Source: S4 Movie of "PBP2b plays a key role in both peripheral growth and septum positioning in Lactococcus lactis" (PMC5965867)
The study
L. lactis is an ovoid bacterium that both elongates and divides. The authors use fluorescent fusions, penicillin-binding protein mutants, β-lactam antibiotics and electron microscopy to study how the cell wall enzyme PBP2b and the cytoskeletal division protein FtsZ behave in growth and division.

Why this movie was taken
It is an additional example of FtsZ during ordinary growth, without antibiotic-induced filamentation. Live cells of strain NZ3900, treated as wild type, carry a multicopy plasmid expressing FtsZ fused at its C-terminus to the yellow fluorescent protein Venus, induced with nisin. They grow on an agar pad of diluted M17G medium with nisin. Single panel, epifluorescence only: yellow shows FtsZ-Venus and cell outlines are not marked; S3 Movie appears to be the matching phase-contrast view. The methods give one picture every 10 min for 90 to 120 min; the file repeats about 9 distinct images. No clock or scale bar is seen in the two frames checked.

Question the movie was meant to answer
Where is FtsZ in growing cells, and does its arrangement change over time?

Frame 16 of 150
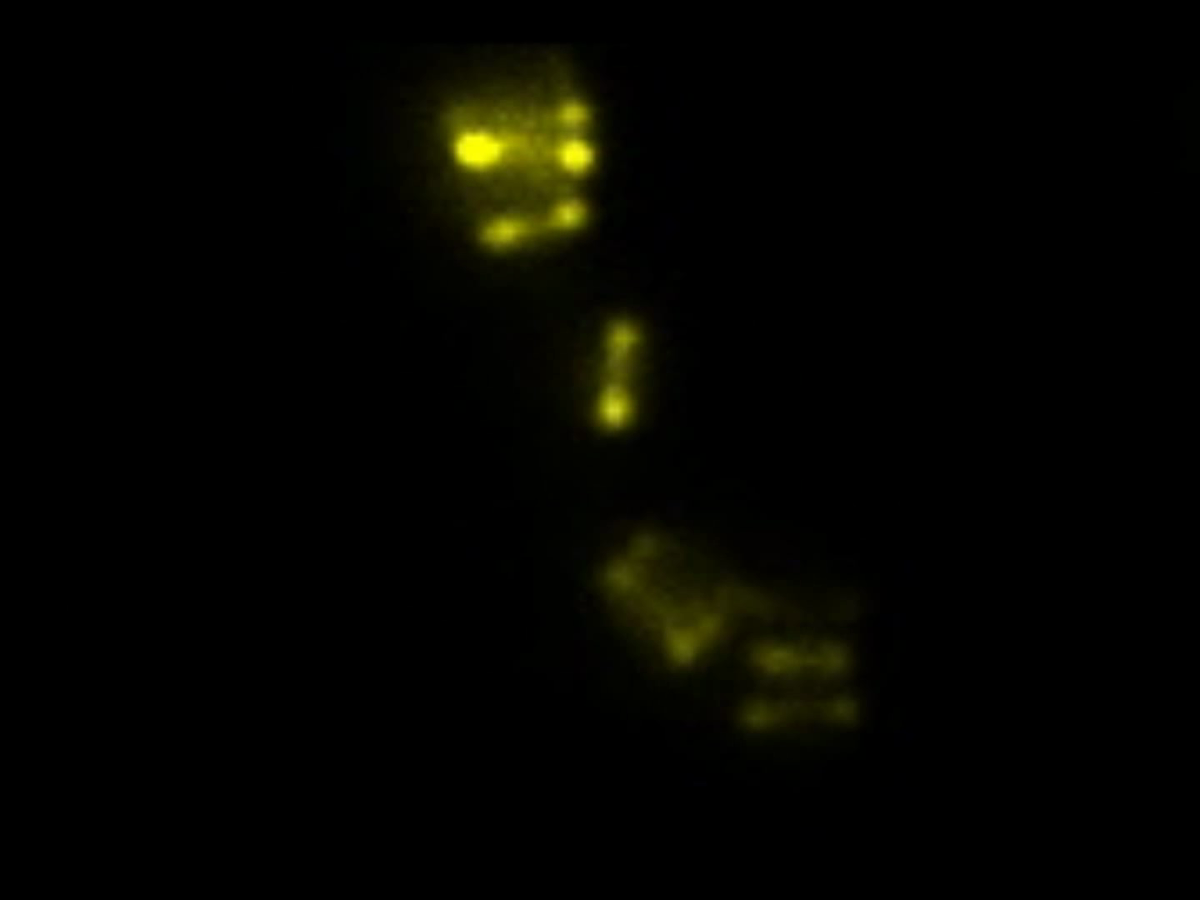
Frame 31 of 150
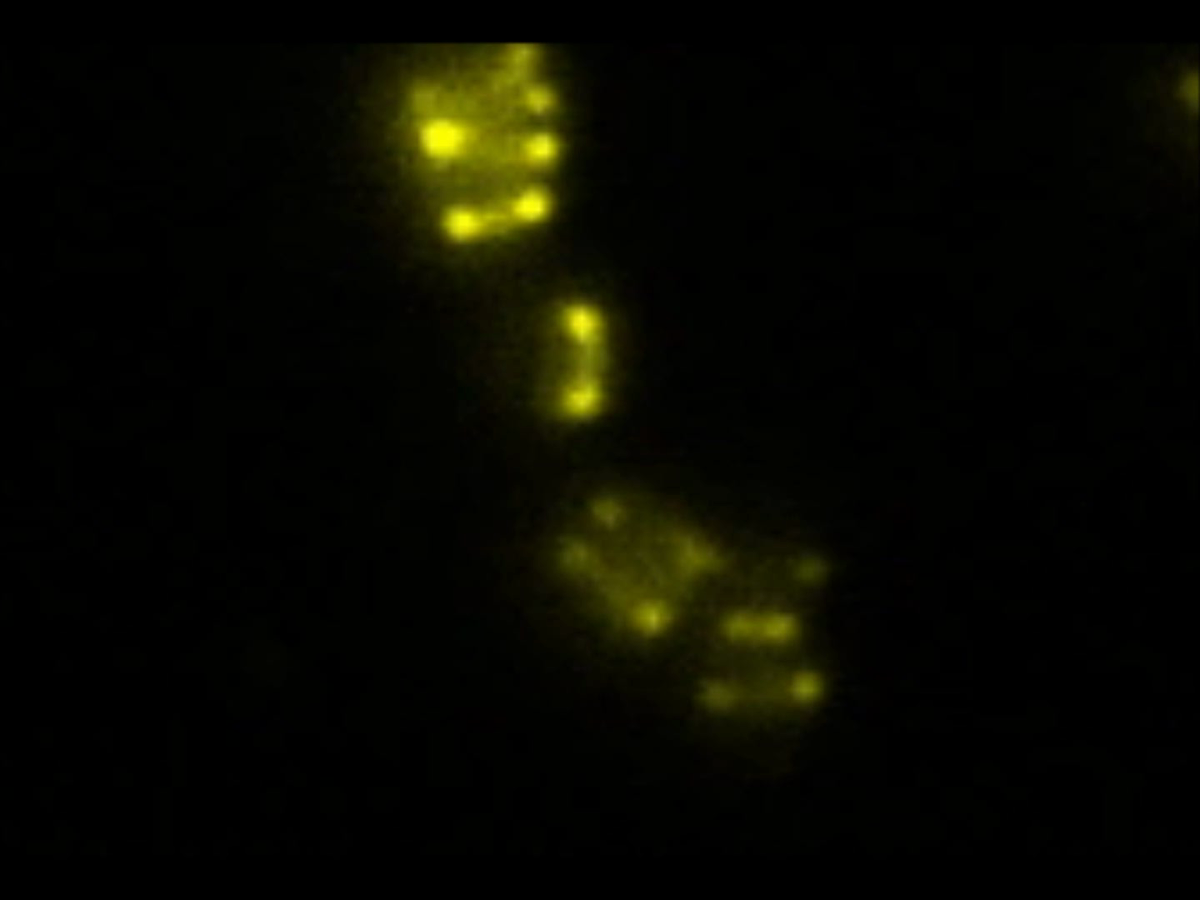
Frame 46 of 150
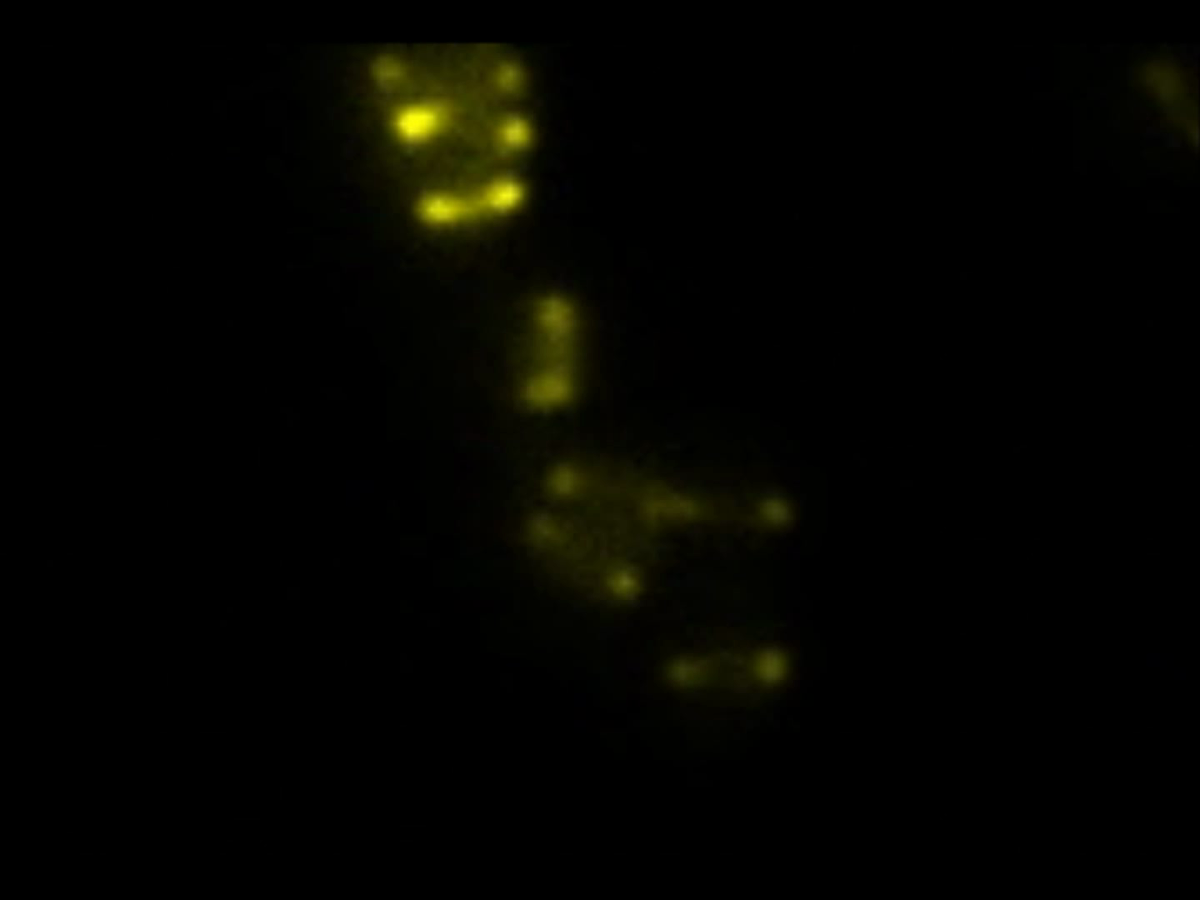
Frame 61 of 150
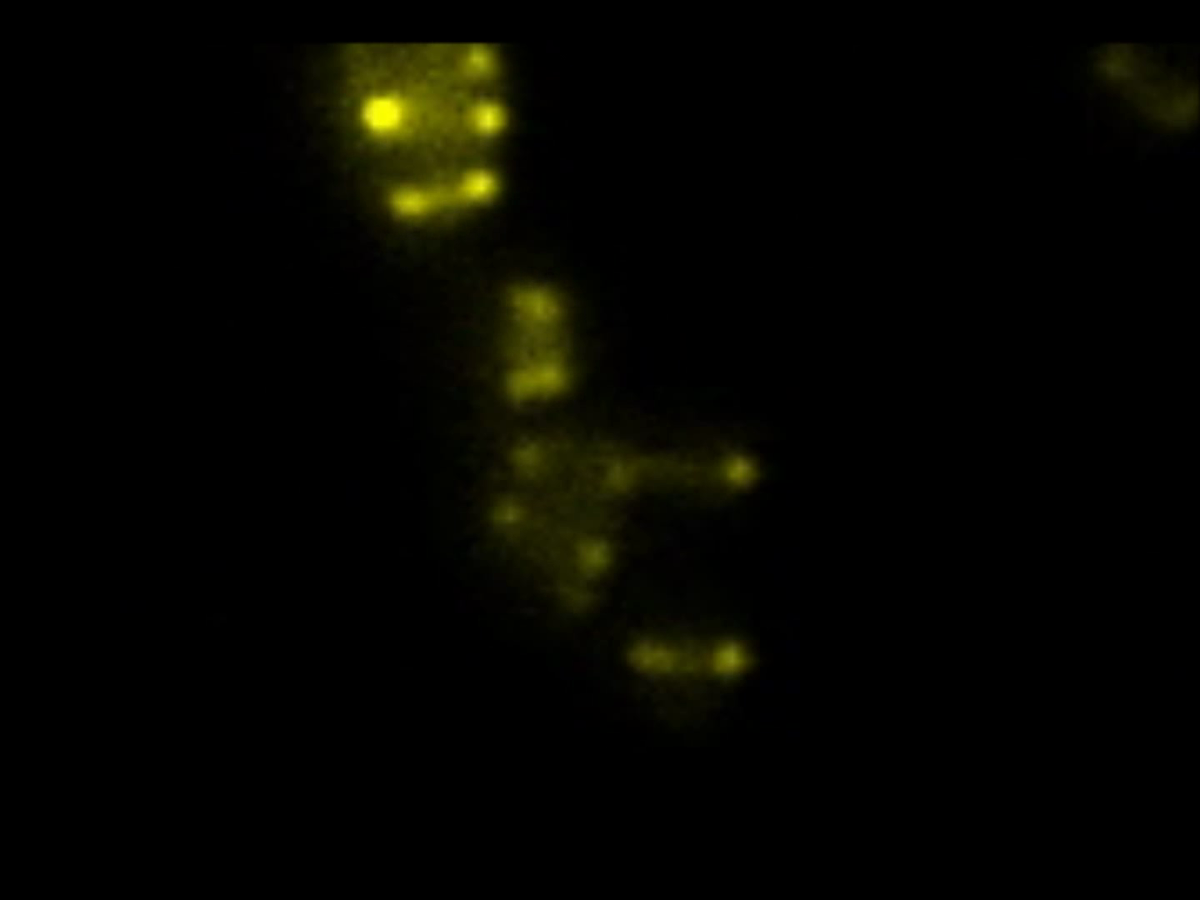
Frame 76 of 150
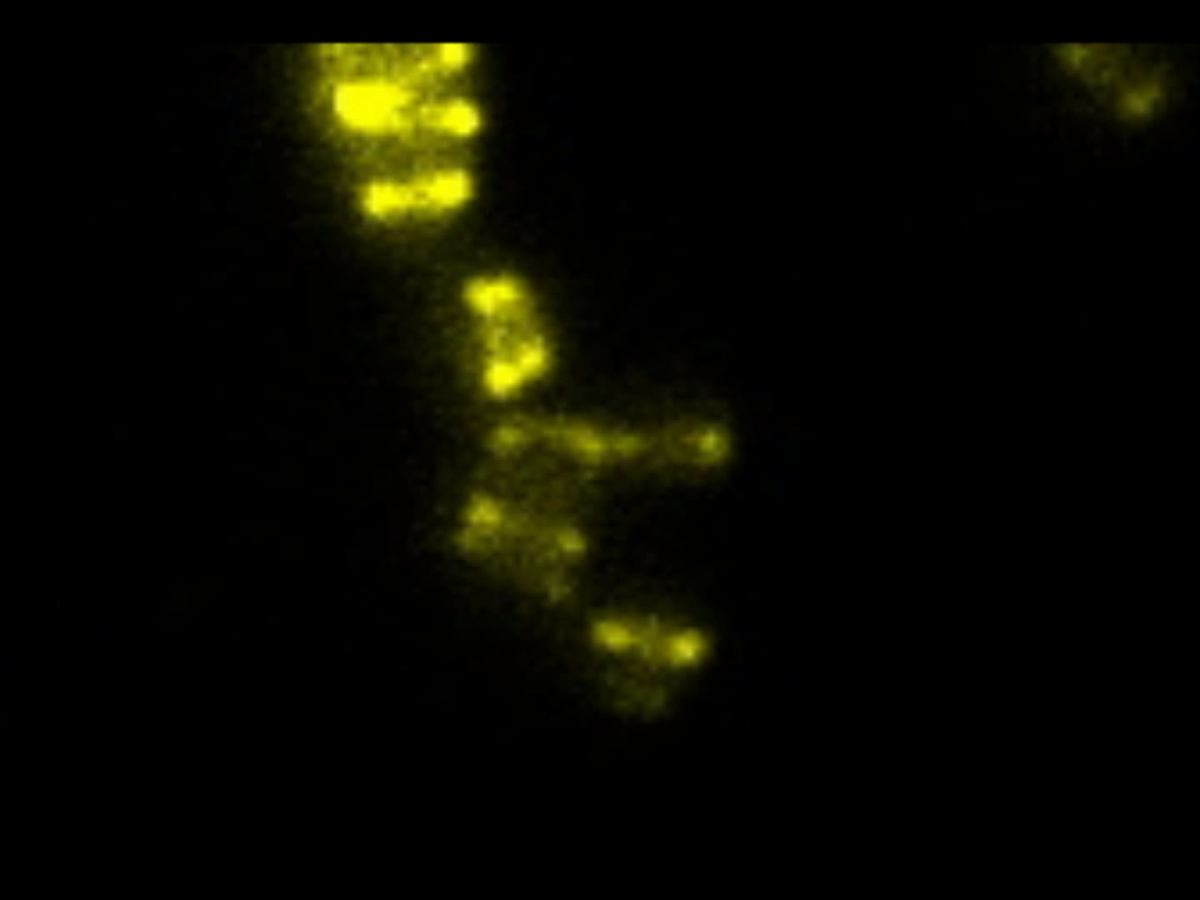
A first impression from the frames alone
The two future daughters seem to get their FtsZ rings one after the other, so one sister is ahead of the other. Seen: at frame 16 the lower group has a full bar on one side of the dividing ring, but only faint signal or a focus on the other side until about frame 46. In the tilted cell the upper ring is already well separated while the far side has only a faint focus from frame 61. At frame 136 the upper daughter holds a full bar and the lower daughter only scattered dim foci. In the upper group the split pair becomes one short bar near the new cleft and one full-width bar, with no third bar resolved. Established: models of ovoid cocci usually show new rings moving out to both daughter equators together. Inference: FtsZ may leave the old ring mainly toward one side first, so sisters could be born at different division stages. Pole age or unequal partner positions could bias the side. Tilt, focus and overlap could hide the second ring.

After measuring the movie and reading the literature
One daughter's FtsZ ring often brightens first
In three of five dividing Lactococcus cells examined, the division protein FtsZ became bright in one future daughter about 20 to 30 minutes before the other, but the favoured daughter was not the first to divide in any of those three.

What this movie cannot test comes first: there is no focus series, no marker of the ring sites and no native-locus fusion, so the cause of any imbalance stays open.

Ovoid cocci build the next pair of FtsZ rings while the old one is closing, usually drawn as an equal pair. The first reader saw one daughter served first. I find a clear leader in 3 of 5 founder cells: upright cell R here and both founders of S2 Movie.

In R the upper ring begins as a shoulder and reaches 0.24, 0.52, 0.57 and 0.79 of its partner's height over four images, then 0.66. The imbalance survives shifting the axis and using only the half away from the neighbour. From the second image the two rings sit at near-equal distances from the old one (52 vs 53, 58 vs 61 px); in the first image they do not, and the weak ring is blurred into its neighbour. In the left founder of S2 the area ratio goes 1.84, 5.16, 3.77, 1.51, 1.26, and from the second of these images the weak ring lies 6-10 px farther out than the leader, so it is behind in amount and not in position. The right founder is lopsided too, but its weak ring is too faint to place.

The other named cells are weaker. The tilted cell has a neck between its two bars, so they may be the two daughter rings. The horizontal cell shows no scorable third ring, and the upper group is too crowded.

Does the favoured sister run ahead in division? It did in 0 of 3 clear mothers; the late-ring sister necked first each time. Ambiguous T goes the other way. With three mothers, two of them neighbours, that is no evidence for a reversal, only none for the reader's inference.

Uneven filling of two sites is my best reading. Focus is the main rival: the weak ring is often wider, although widths nearly match in the left founder when the imbalance is greatest. A MapZ-like guide is inference only.

The source paper plots this without remark: in S3 Fig two of three cells show D1 well before D2, one of them the S2 cell measured here. Fig 2B and S2 Fig look even by eye. The event is already described in pneumococcus, where one nascent ring precedes the other about half the time (PMC6386697). What is left is a longer imbalance in a few cells of a second species, with no link seen to division order.

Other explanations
1. Tilt, focus or blending dims one ring (about 25% as the main cause). For: the weak ring is wider in R at frames 8 and 23, and in the S2 left founder at 68 (23.8 vs 17.2), 98 (20.7 vs 14.6) and 113 (16.1 vs 13.9); daughter 'd' of the S2 right founder is short and stays dim (peak 35-63). Against: widths nearly match in the left founder at 83 (13.3 vs 12.0), where the imbalance is largest, and at 128 (11.7 vs 11.4); the imbalance shrinks within 30 min.

2. The second bar is the authors' 'double ring' (M') stage, about 15%. Plausible for R at frame 8 and T; M' seems to become D2 in their cell #3. It changes the name, and would itself be a one-sided start.

3. Neighbour glow. Unlikely in R: T lies on the weak ring's side, and the half away from T shows equal or stronger imbalance; glow outside is 0.4-4.6 grey levels and similar at the three rings. Possible in T and in the S2 right founder, whose axis passes close to the other founder's bars.

4. Pole age sets the side: not supported in S2, where the leader faces the outer end in one founder and the shared end in the other. n = 2 and older history unknown.

5. Multicopy, nisin-induced fusion, thin medium or light stress: untested. S1 Fig shows a full-length fusion but complementation only for Venus-PBP2b.

6. Display scaling or bleaching: should not change the order of rings within one image, but clipping or gamma could alter ratio sizes.

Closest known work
PMC6386697 (Perez 2019, S. pneumoniae; opened): 'nascent FtsZ rings form asynchronously on both sides of mature septal rings, with one nascent FtsZ ring detected slightly before the other ~50% of the time' (Fig 2A). Same: one flanking ring starts before the other, in about half of cells. Differs: other species, TIRF kymographs under 10 min with a slight lag; here about 20-30 min imbalance at 10-min sampling, plus a look at which sister divides first. Left as new: only the species, the longer imbalance in 3 cells, and the failure of ring order to predict division order (0 of 3).
PMC8687745 (opened by keyword): FtsZ on MapZ rings rises as septal FtsZ falls; no one-sided order in the passages read.
PMC12203958 (review, opened by keyword): MapZ ring splits and moves to both halves.
PMC4931243 (not opened; abstract only).

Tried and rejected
Lower group as one dividing cell: it is two. T as a clean example: neck between its bars by frames 113-128. Horizontal cell: no third ring scorable. Symmetric spacing in the S2 right founder: fits unstable. Steady decline of the ratio in the S2 left founder: it first rises from 1.84 to 5.16. Fixed pole-age side: not seen in S2. Neighbour glow in R: not supported. Early ring predicts early division: 0 of 3. A true reversal: n too small. Searches for sister asynchrony in ovococci gave no closer title or abstract than PMC6386697.

